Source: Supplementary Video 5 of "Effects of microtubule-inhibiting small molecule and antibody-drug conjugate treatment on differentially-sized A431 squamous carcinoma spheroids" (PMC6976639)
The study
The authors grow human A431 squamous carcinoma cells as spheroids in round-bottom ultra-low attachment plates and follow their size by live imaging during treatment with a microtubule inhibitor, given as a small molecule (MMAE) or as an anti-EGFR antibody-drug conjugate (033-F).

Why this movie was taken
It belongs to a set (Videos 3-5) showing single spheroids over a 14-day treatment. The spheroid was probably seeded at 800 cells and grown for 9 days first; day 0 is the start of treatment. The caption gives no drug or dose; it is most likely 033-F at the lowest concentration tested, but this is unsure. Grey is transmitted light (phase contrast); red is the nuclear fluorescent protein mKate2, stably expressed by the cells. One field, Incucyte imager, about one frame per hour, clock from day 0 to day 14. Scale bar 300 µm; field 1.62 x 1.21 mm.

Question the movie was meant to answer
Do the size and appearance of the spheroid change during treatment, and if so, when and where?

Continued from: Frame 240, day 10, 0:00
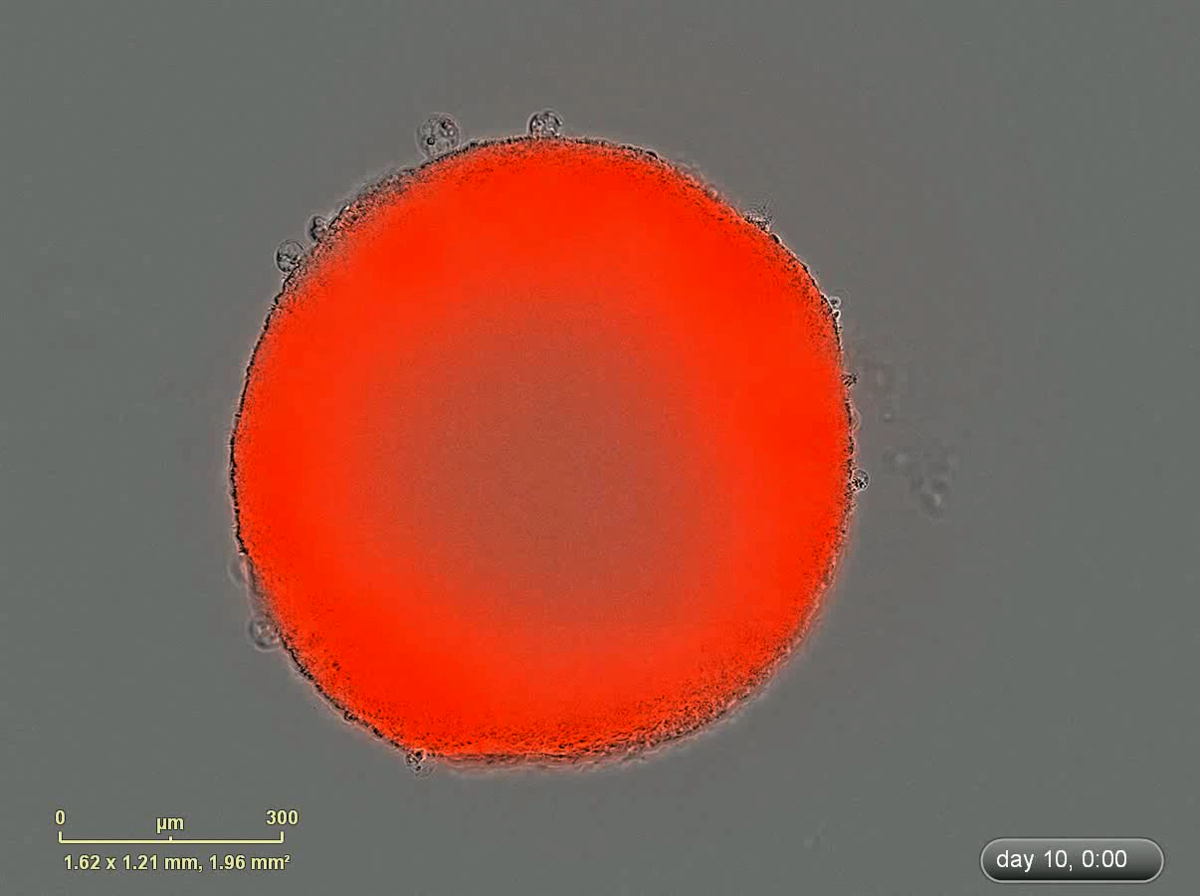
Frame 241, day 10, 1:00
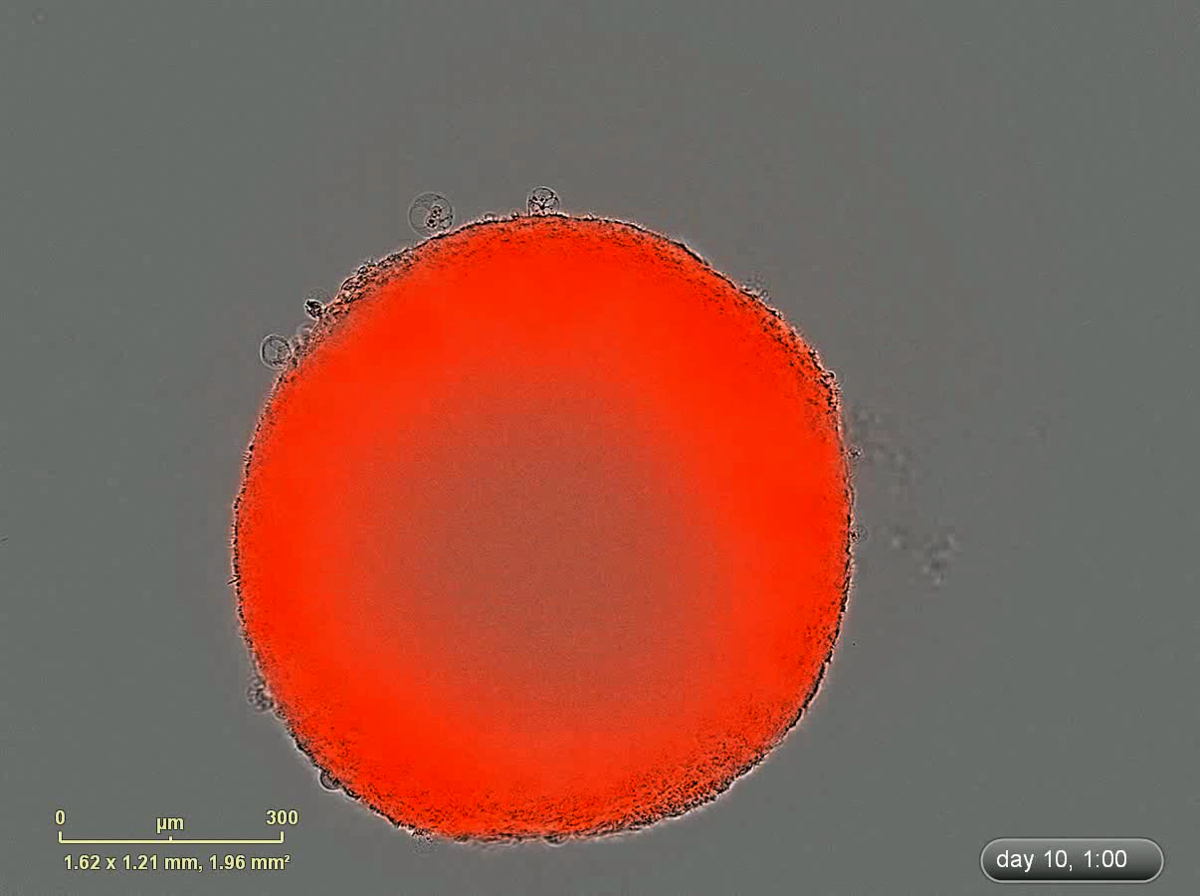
The spheroid holds its size for another hour, about 835-840 µm across, so outer-cell gain still offsets surface death. The mass and nearby debris are displaced together by about 100 µm, so the field has moved; the tissue has not migrated.

The dying surface cells are at different stages. The oldest ballooned cell, now in focus and about 60 µm wide, is mostly clear, with its granular remains gathered to one side. Its thin membrane therefore still holds fluid and has not burst. Its younger neighbour stays near 45 µm, with strands and granules crossing a clearer interior, so its swelling has slowed. On the upper shoulder, one body looks clearer and sits about 30 µm farther along the rim, while its neighbour keeps its place; its adhesions have probably weakened.

On the lower flank, the two pale bodies no longer match their earlier positions. They may have slid, collapsed or detached, but focus leaves this open. The mKate2-rich shell and depleted core are unchanged.

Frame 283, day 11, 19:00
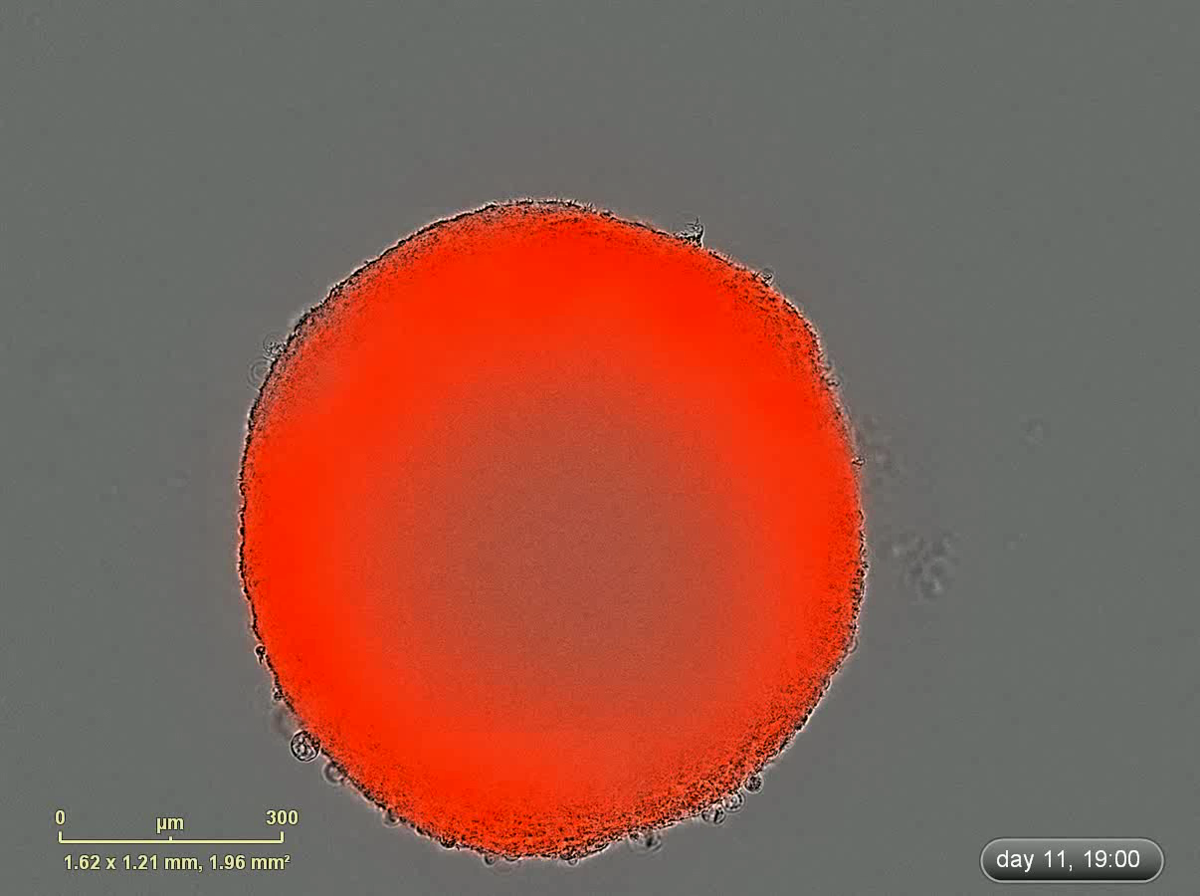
The spheroid keeps growing, more slowly than before: its mean diameter creeps from about 846 to 861 µm over 42 hours, some 0.35 µm per hour. Most of the gain is along one axis, so the mass is becoming slightly oval. Outer cells probably still divide faster than they are lost, but uneven growth and a turning or flattening body cannot be separated in projection.

The main change is inside. The mKate2-poor core widens from about 440 to 470 µm, faster than the spheroid itself, and drifts toward the debris side, where the shell becomes narrower and weaker. Reporter loss is probably spreading through starved or dying cells, although a slowly turning body that brings an eccentric core into profile could account for the drift.

Surface death peaks and then eases. Over the first hours of day 10 about five ballooned bodies stand on the upper flank and shoulder; most turn clear, and one persists until about day 10, 18:00 as a faint sphere about 60 µm wide with granules gathered near its base. Others swell there until about day 11, 12:00. They then disappear by bursting, detaching or leaving the focal plane, and the upper flank is smoother, while a few granular, clear-walled bodies stud the lower flank. Debris beside the mass does not build up.

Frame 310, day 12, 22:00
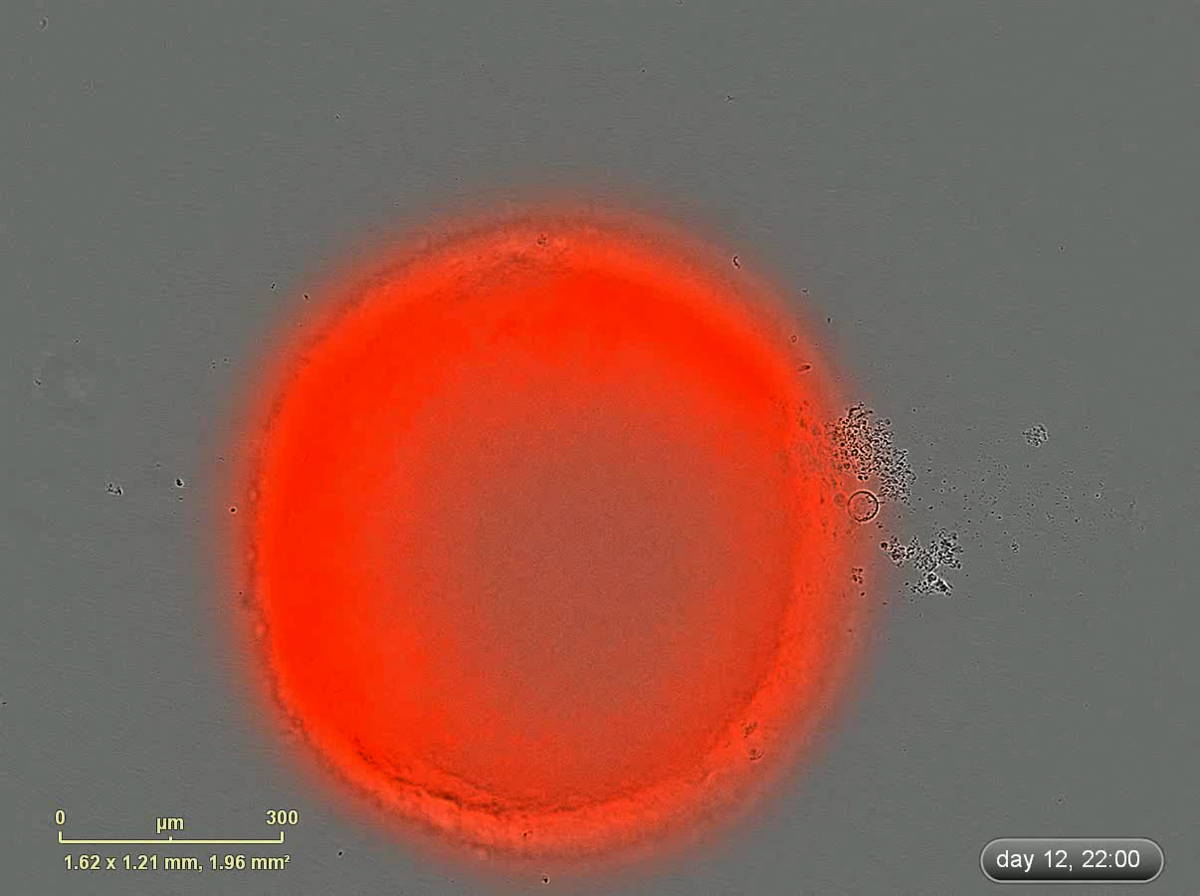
The spheroid has stopped gaining measurably: its mean diameter is still about 860 µm at day 12, 16:00, so outer-cell division and loss are close to balanced. Cohesion holds, and mKate2-expressing cells still surround the depleted core. While the rim is in sharp focus the core goes on widening, to nearly 490 µm, and shifts farther toward the debris side, where the shell is thinner and weaker. Reporter loss may thus still be spreading without growth to offset it, or a turned body may show an eccentric core. From day 12, 17:00 focus lies near the well floor, so the blurred rim is neither swelling nor loosening, but the off-centre core is not created by that focus.

Surface death remains a trickle. The granular ballooned cell on the lower flank turns clear by day 11, 21:00 and is gone by 23:00; a similar one is visible on that flank at day 12, 9:00 and 13:00.

On the floor, granular clumps match debris seen blurred earlier, so they are not a new burst. Beside them lies a clear, thin-walled sphere that was not there at day 12, 1:00. It widens from about 35 to 40 µm between day 12, 17:00 and 22:00 as its clear interior fills it: probably a dying, ballooned cell that came off intact and is still taking up water.

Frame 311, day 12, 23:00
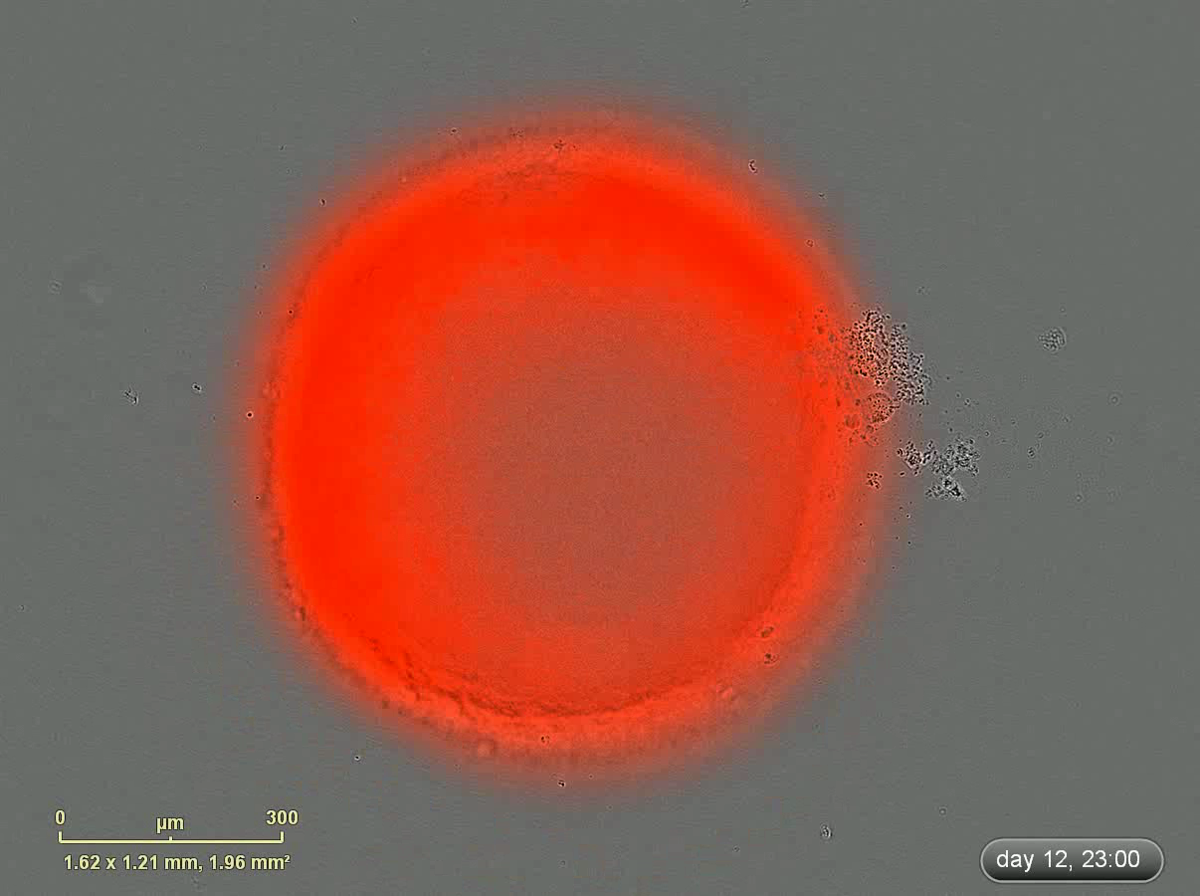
The spheroid shows no clear biological change in this hour. It keeps its size, cohesion and mKate2-rich shell, so outer-cell gain and loss remain close to balanced. The mass and the floor debris are displaced together by about 130 µm, so the field has moved and the tissue has neither migrated nor rolled.

The core still looks off-centre, with a weaker shell on the debris side. It already looked so when the rim was last in sharp focus, so the low focus alone does not explain it; local reporter loss and a turned, eccentric core both remain possible.

The detached ballooned cell keeps its place among the granular clumps and its width of about 40 µm, but its interior now looks granular instead of clear. A slight focus change could bring its remains into view; alternatively, its contents may have been stirred or it may be starting to break down. It has not visibly burst. The clumps keep their outlines, so there is no new burst of shedding.

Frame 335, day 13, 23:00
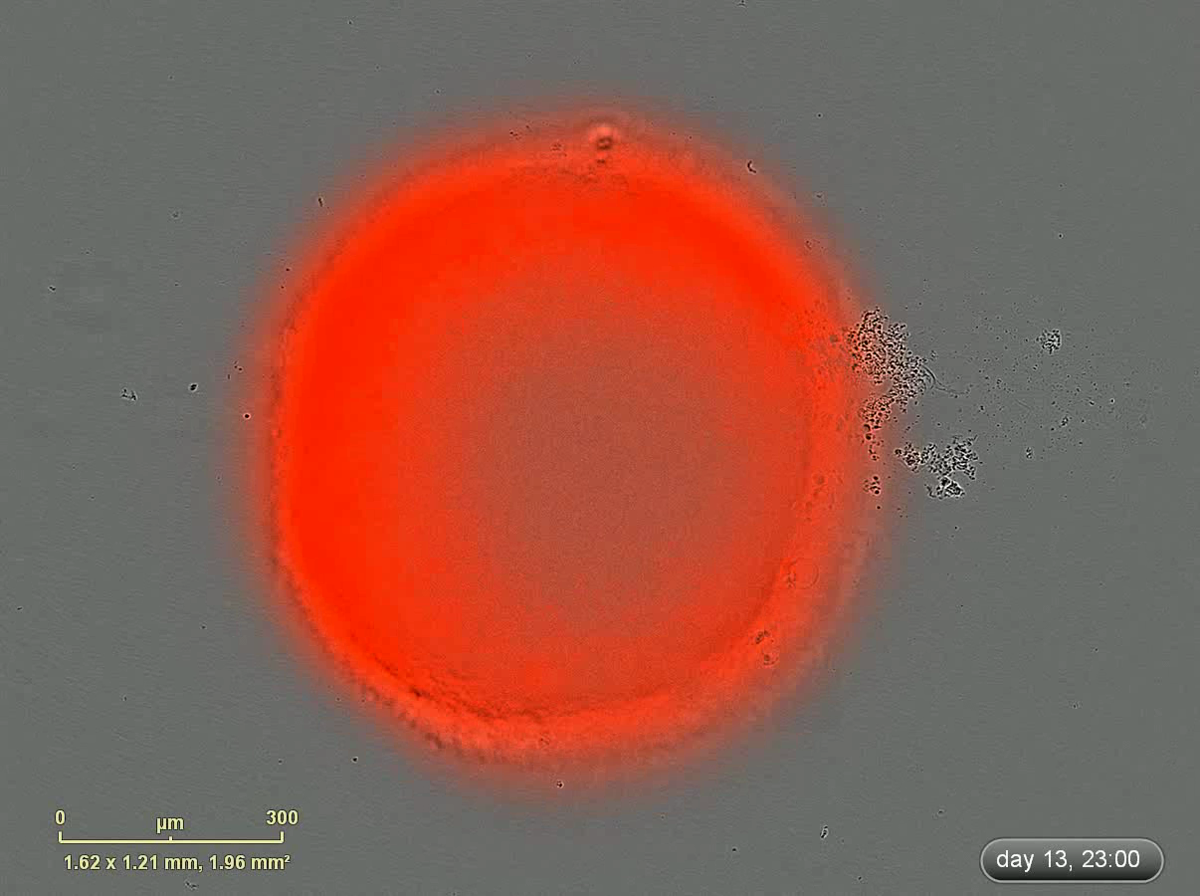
The spheroid ends treatment close to balance, with outer-cell division still replacing surface losses: in the sharply focused views at day 13, 0:00 and 2:00 it is about 858 µm across, as half a day before, and later views near the floor show no further change. The mKate2-rich shell and depleted core also persist. The core is clearly off-centre in those sharp views too, with a thinner, weaker shell on the debris side, so this is not a focus effect; reporter loss there or a turned, eccentric core could explain it.

One detached cell, meanwhile, is breaking up. The granular ballooned cell beside the spheroid still has a roughly round outline at day 13, 3:00, then becomes irregular over the next hours and leaves small clumps. Membrane rupture and release of contents would explain this. The other clumps farther out keep their size and place. On the upper rim, a rounded body shows from about day 13, 4:00; by 11:00 it, or another, sits somewhat farther along and remains there, probably a dying cell still attached. From about day 13, 15:00 a few clear-walled bodies also show low on the debris side, so surface cells are still ballooning.

Overall, projected area has roughly doubled since day 0, so any drug effect slowed growth at most, without shrinking the mass; nutrient limitation could also explain the slowing.

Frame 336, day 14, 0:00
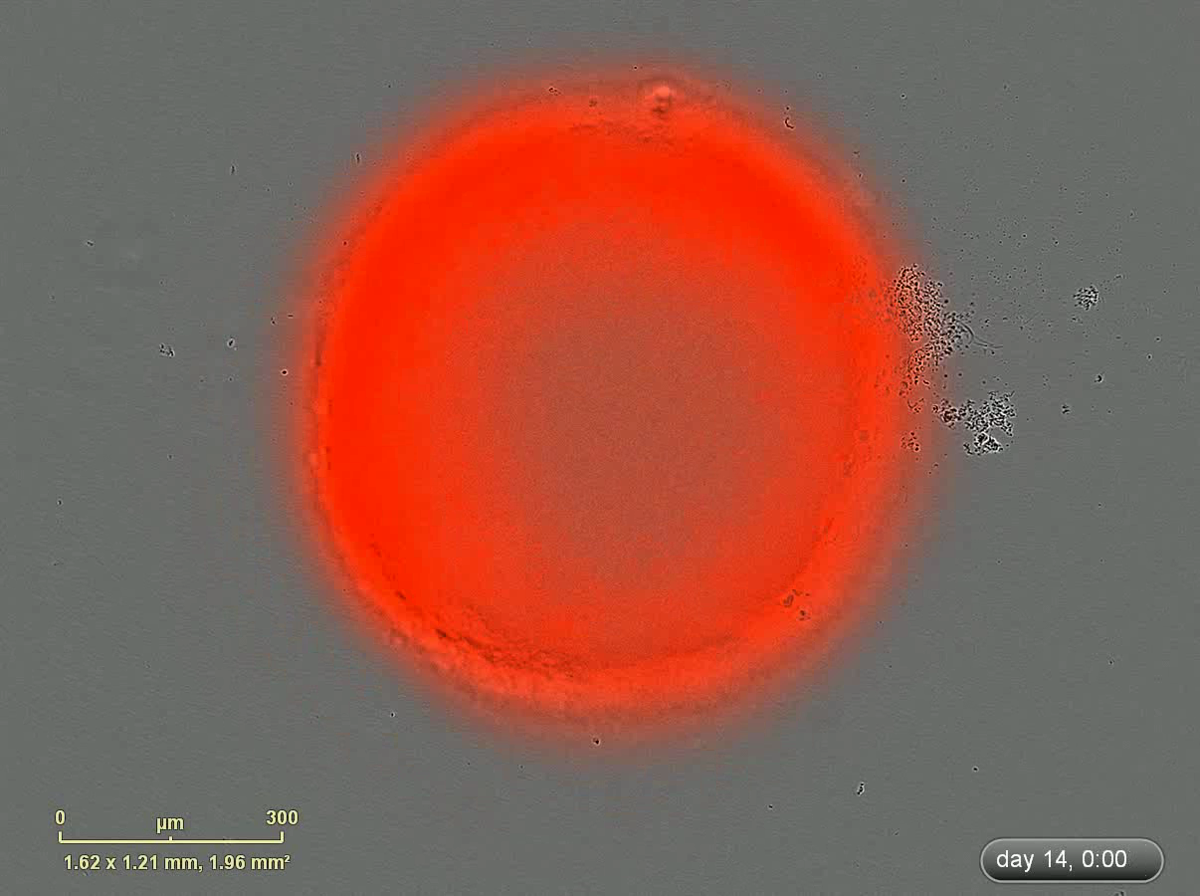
The spheroid ends the 14 days with its size unchanged over the last hour, still cohesive, with mKate2-expressing outer cells around a depleted core. The whole field has shifted by about 75 µm, carrying spheroid and floor debris together, so most of the apparent movement is not biological.

On top of that shift, the dying cell on the upper rim and the dark surface patch beneath it move together about 30 µm farther along, toward the debris side, while features on the lower rim keep pace with the floor. The unattached mass has therefore probably turned or tipped slightly. The dying cell remains attached. The shell on the debris side looks somewhat stronger, and the core more evenly enclosed. Cells could not regain reporter that fast, so viewing angle probably explains at least part of the core's earlier off-centre look, though focus may contribute.

The debris clumps keep their outlines, so no new burst of shedding closes the movie.

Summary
A431 cells, held together by cell-cell adhesion, form a spheroid in which size depends on outer-layer division outpacing death and shedding. A microtubule inhibitor should tip this balance by arresting mitosis. The spheroid nevertheless grew from about 615 µm across to 705 µm by day 1, 19:00 and 780 µm by day 4, 14:00. Growth slowed smoothly, from about 2.2 µm of diameter per hour to 0.8, then held near 0.5 from day 5 to day 9 (about 843 µm at day 9, 12:00). It fell further to reach about 860 µm by day 11, 19:00, with no measurable change afterwards. Meanwhile the centre, slightly weaker from the start, lost mKate2 signal, leaving by day 2 a dull core, probably starved or dying, inside a strongly expressing shell. The core was about 410 µm wide at day 7, held near 420-425 µm to day 9, then widened to nearly 490 µm by day 12 and became off-centre. Scattered surface cells rounded, and from day 8 some ballooned and probably died, most often early on day 10. One apparently detached and broke up on the well floor by day 13, but the mass stayed cohesive.

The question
Yes: both size and appearance changed. Projected area roughly doubled, mostly in the first six days, then crept up to about day 11-12; the spheroid never visibly shrank or broke apart. Appearance changed in the centre, where mKate2 signal fell mainly from day 1-2 and the dull zone spread again from day 10, and at the rim, where ballooned cells were clearest on days 9-10. Compare days 0, 6 (19:00), 7 (18:00), 10 (1:00) and 12 (13:00); day 14 is focused near the well floor, so its wide glow is not growth. Little of this needs drug. A companion spheroid assembling from loose cells, presumably untreated, grows at about the same rate at the same size up to about 810 µm, forms an equally wide core and carries a few ballooned cells. Two companions from the treated set behave differently: they grow little and then shrink, lose mKate2 throughout, and carry dense ballooned cells or a loose crown. The drug effect here is therefore weak at most, although a small one, or one after day 7, cannot be excluded without a matched control.

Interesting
The core kept its width on days 8-9 while the spheroid grew, then widened as growth faded. Oxygen and nutrient supply may set the border, and reporter loss may have advanced later. The widening is measured in focused frames, but a turning body explains at least part of the off-centre look, since it lessened within the last hour as the body turned. Sections stained for hypoxia, cleaved caspase-3 and Ki-67 would test the cause, including whether mKate2 loss means death or poor maturation.

Some surface cells swelled over hours into clear-walled spheres 40-60 µm wide, without clear mKate2 signal, and stayed attached. Water entry during lytic death fits. Similar spheres are few in the presumably untreated companion and dense in a treated one, so drug may make them commoner without being required. Viability dye, phospho-histone H3 and untreated controls would help.

Growth persisted for days under probable treatment. Outer cells may bind most of the conjugate, or the dose may be too low. This is speculative: labelled conjugate and mitotic markers mapped by depth, across doses and against MMAE, could separate these.

